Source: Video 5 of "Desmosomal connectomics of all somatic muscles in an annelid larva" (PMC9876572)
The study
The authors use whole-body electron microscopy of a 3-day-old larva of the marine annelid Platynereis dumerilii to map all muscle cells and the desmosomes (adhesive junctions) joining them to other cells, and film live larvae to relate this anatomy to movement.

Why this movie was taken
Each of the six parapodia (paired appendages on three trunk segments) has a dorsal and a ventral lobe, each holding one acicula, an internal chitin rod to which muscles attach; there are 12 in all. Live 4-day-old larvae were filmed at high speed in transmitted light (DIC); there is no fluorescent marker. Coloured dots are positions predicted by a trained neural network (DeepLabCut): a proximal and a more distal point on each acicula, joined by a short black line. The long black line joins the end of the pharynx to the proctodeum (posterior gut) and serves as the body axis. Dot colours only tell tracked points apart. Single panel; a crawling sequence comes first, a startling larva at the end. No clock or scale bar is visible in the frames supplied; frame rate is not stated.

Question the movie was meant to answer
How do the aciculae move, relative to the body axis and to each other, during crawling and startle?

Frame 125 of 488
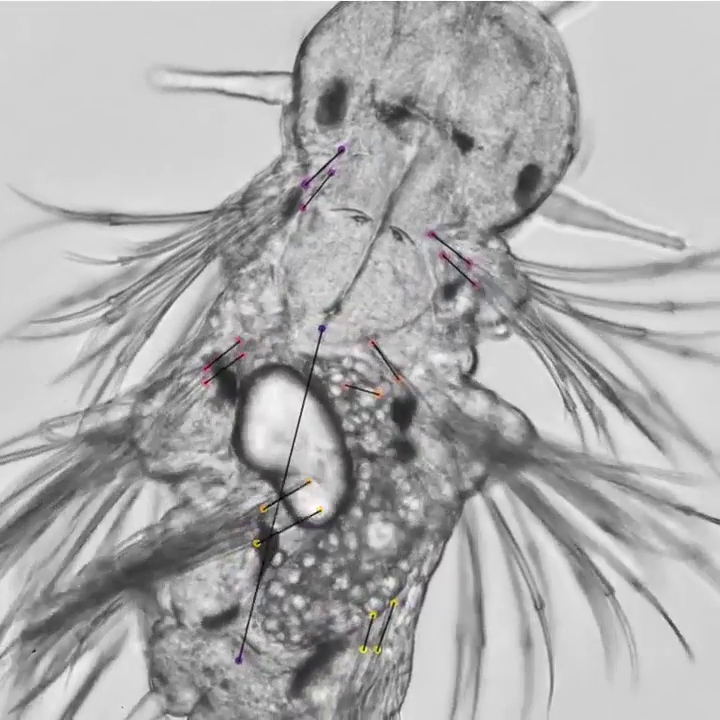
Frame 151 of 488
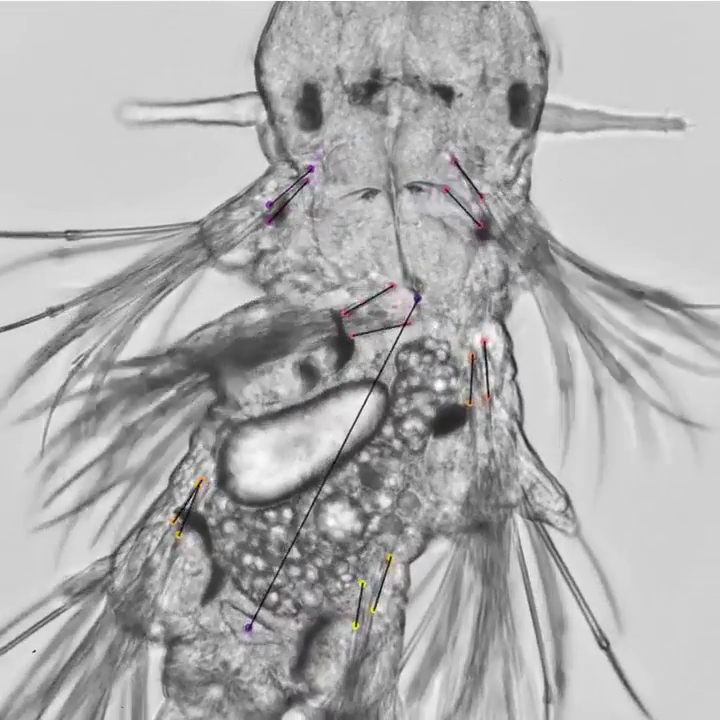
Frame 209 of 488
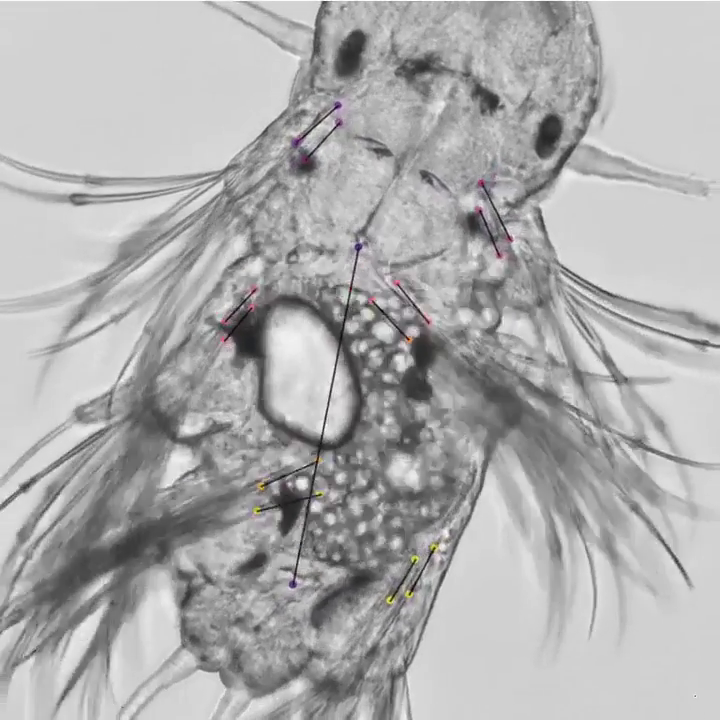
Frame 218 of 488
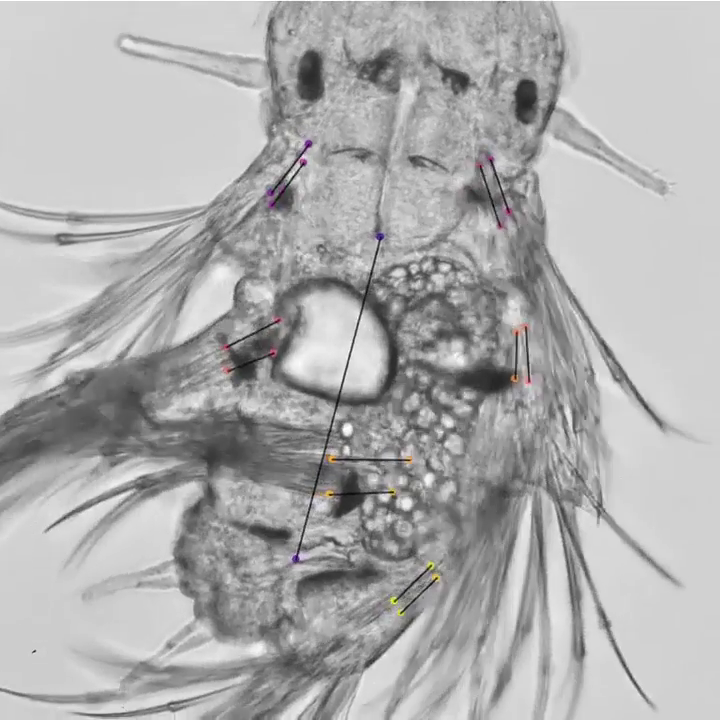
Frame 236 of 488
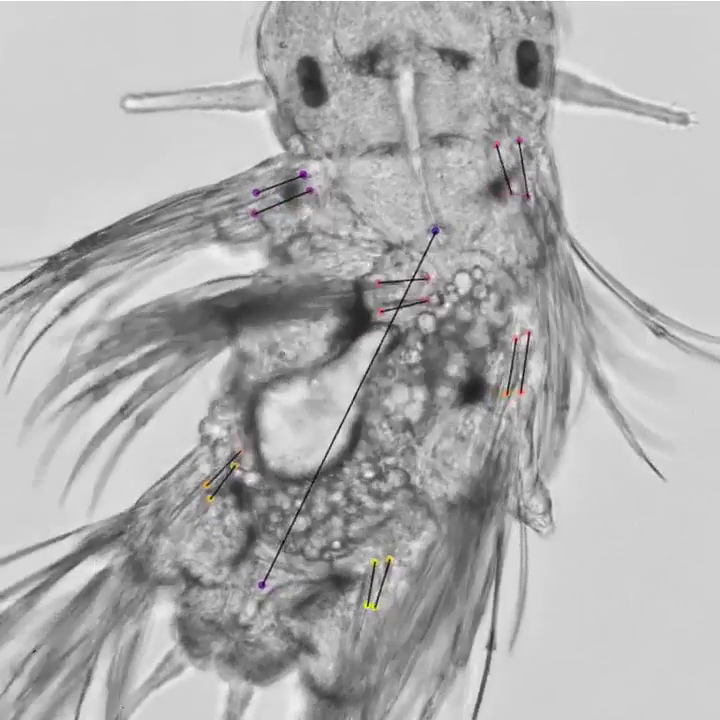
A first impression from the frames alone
The trunk axis shortens and lengthens about twice per limb cycle. By eye from the tracked line, the axis is short near 125, 167-181, 218, 251, 286 and 334, and roughly 10-25% longer near 151, 195, 236, 265-271 and 307. Short phases match retraction of either third parapodium; most long phases match retraction of a second. The rear end seems to move back and forth more than the pharynx end. Pure side-to-side bending with full lengthening of the other flank would roughly conserve midline length, so a concertina-like component at double the limb frequency may ride on the bend. Probable cause: each flank contracts once per cycle and the other does not fully compensate. This could add to stride length, and it means the reference axis is itself moving.

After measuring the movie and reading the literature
Crawling larva's trunk ends approach twice per step
In one crawling marine worm larva, the distance from the end of the throat to the hindgut shrinks and grows by 12-25% twice in every limb cycle, but whether the trunk wall truly shortens or the gut is folded and pushed aside is not settled.

The test that could have closed the matter came out split. The first reader said that a curved midline of constant length would refute a concertina movement. For a line of gut tissue followed by optical flow, that is roughly what I found: in only 1 of 5 bouts did it shorten by more than 3%, while the straight axis lost 14-20%. For a midline placed by eye between the trunk walls, it is not: 3 of 3 pairs shorten, by about the same ratio as the axis (1.21-1.23), since the walls do not bow enough. That wall trace is only six frames and is mine.

The observation is firm for one larva. In frames 125-335 the axis has six troughs and five peaks, 12-25% apart, period 36.6 frames against about 75 for the third limbs. All six troughs fall near the drawing-in of a third limb, left and right in turn; all five peaks near that of a second limb. The resting line varies by 0.33 px. Measured from the eyes, all nine steps keep their sign but are smaller, 4-16%. Part of the late swings and all of the slow rise in peak length are due to the pharynx end moving toward the head.

Whole-field tissue flow shows axial shortening with lateral widening, also with limbs masked, and bending separately at the limb period. But this is a linear average and may absorb folding. By halves, the front shortens while the rear lengthens, with limbs masked too. The most consistent picture, at about 60%, is a trunk wall that shortens while an incoming third limb bows and pushes the gut. That alternating flank muscles cause it is untested: no muscle was recorded in crawling larvae, and the paper could not resolve muscle groups then.

The front gains ground in 5 of 5 lengthening bouts and the rear in 5 of 5 shortening bouts, but each slips back in 4 of 5 of the opposite bouts. Whether stride increases is not shown.

The paper uses the line only as a reference for angles and mentions left-right bending; its figures for this experiment, including the phalloidin supplement, show no axis length. New here is the phase-locked doubled rhythm of that reference line. No replicate crawling larva exists in the movies; the startled larva shortens once. Classic nereid papers could not be opened. A modest result.

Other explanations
1. Ends approach because the inside folds or bows at near-constant length. For: gut material line, 4 of 5 bouts. Against: the wall midline adds only 0.3-4.2% to the chord, whereas a 400 px midline would need a sideways offset of about 114-120 px at the troughs, not seen in the walls. About 25% as the main cause for the trunk; likely true of the gut.
2. Pharynx marker sliding. Real but partial: eye-to-pharynx distance falls 218 to 141 px, inflating the later peaks, and takes about 20 px of the swings around frame 286. The eye-based length does not grow over time. About 5% as the main cause.
3. Limb-driven pushing of gut contents. Supported as a contributor: antiphase halves remain with limbs masked. It could also drive part of the end-to-end change; not separable here.
4. Tilt, focus or zoom. Eye separation has no rhythm at extremes but drifts up 206 to 225 px (9%), so slow height or scale change is not excluded; it cannot give a rhythm. Lateral strain rises as axial falls. About 5%.
5. Tracking error. Dots lie on visible landmarks in inspected frames. Under 2%.

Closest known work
Nearest opened: PMC9876572 (source). Same larva, movie and axis; reports acicular cycles and left-right bending. Left as new: the axis itself changes 12-25% at twice the limb frequency, phased to third and second limbs.
PMC6294549 (opened, passages): Platynereis startle with longitudinal, oblique, axochord and parapodial contraction, bilaterally symmetric; not a crawling rhythm.
PMC8511760 (opened, passages): scale worm crawling and swimming, longitudinal muscles needed for undulation; no trunk length in the passages read.
PMC5054868 (opened, passages): axochord review; no length rhythm in the passages read.
PMC13641892 (opened, passages): larval Platynereis crawling speed and track straightness; no body shape in the passages read.
PMC9199175, PMC12015574 (search abstracts only): fly larva and caterpillar crawling; I class these as the known kind from general knowledge.
Gray 1939 and Mettam 1967 (adult nereids), cited in PMC8511760, were not available and may contain it.

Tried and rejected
Rejected: slow growth of peak length as trunk growth (pharynx sliding); Video 6 as a replicate. Withdrawn from my first version: that flow strain by itself excludes bending or folding; that the simple flank model is well supported.
Not relied on: the long un-reseeded gut line, whose polyline was 331 px at the start, 358 and 372 at two left-limb troughs, 389, 449 and 457 at the three right-limb troughs and 431-459 at peaks; nodes were pulled by the right third limb and segments ran from 16 to 178 px. It nevertheless went against the reading, and the re-seeded run agrees with it in not following the chord.
Failed calls: 1, 11, 14 (redone in 5 and 17).

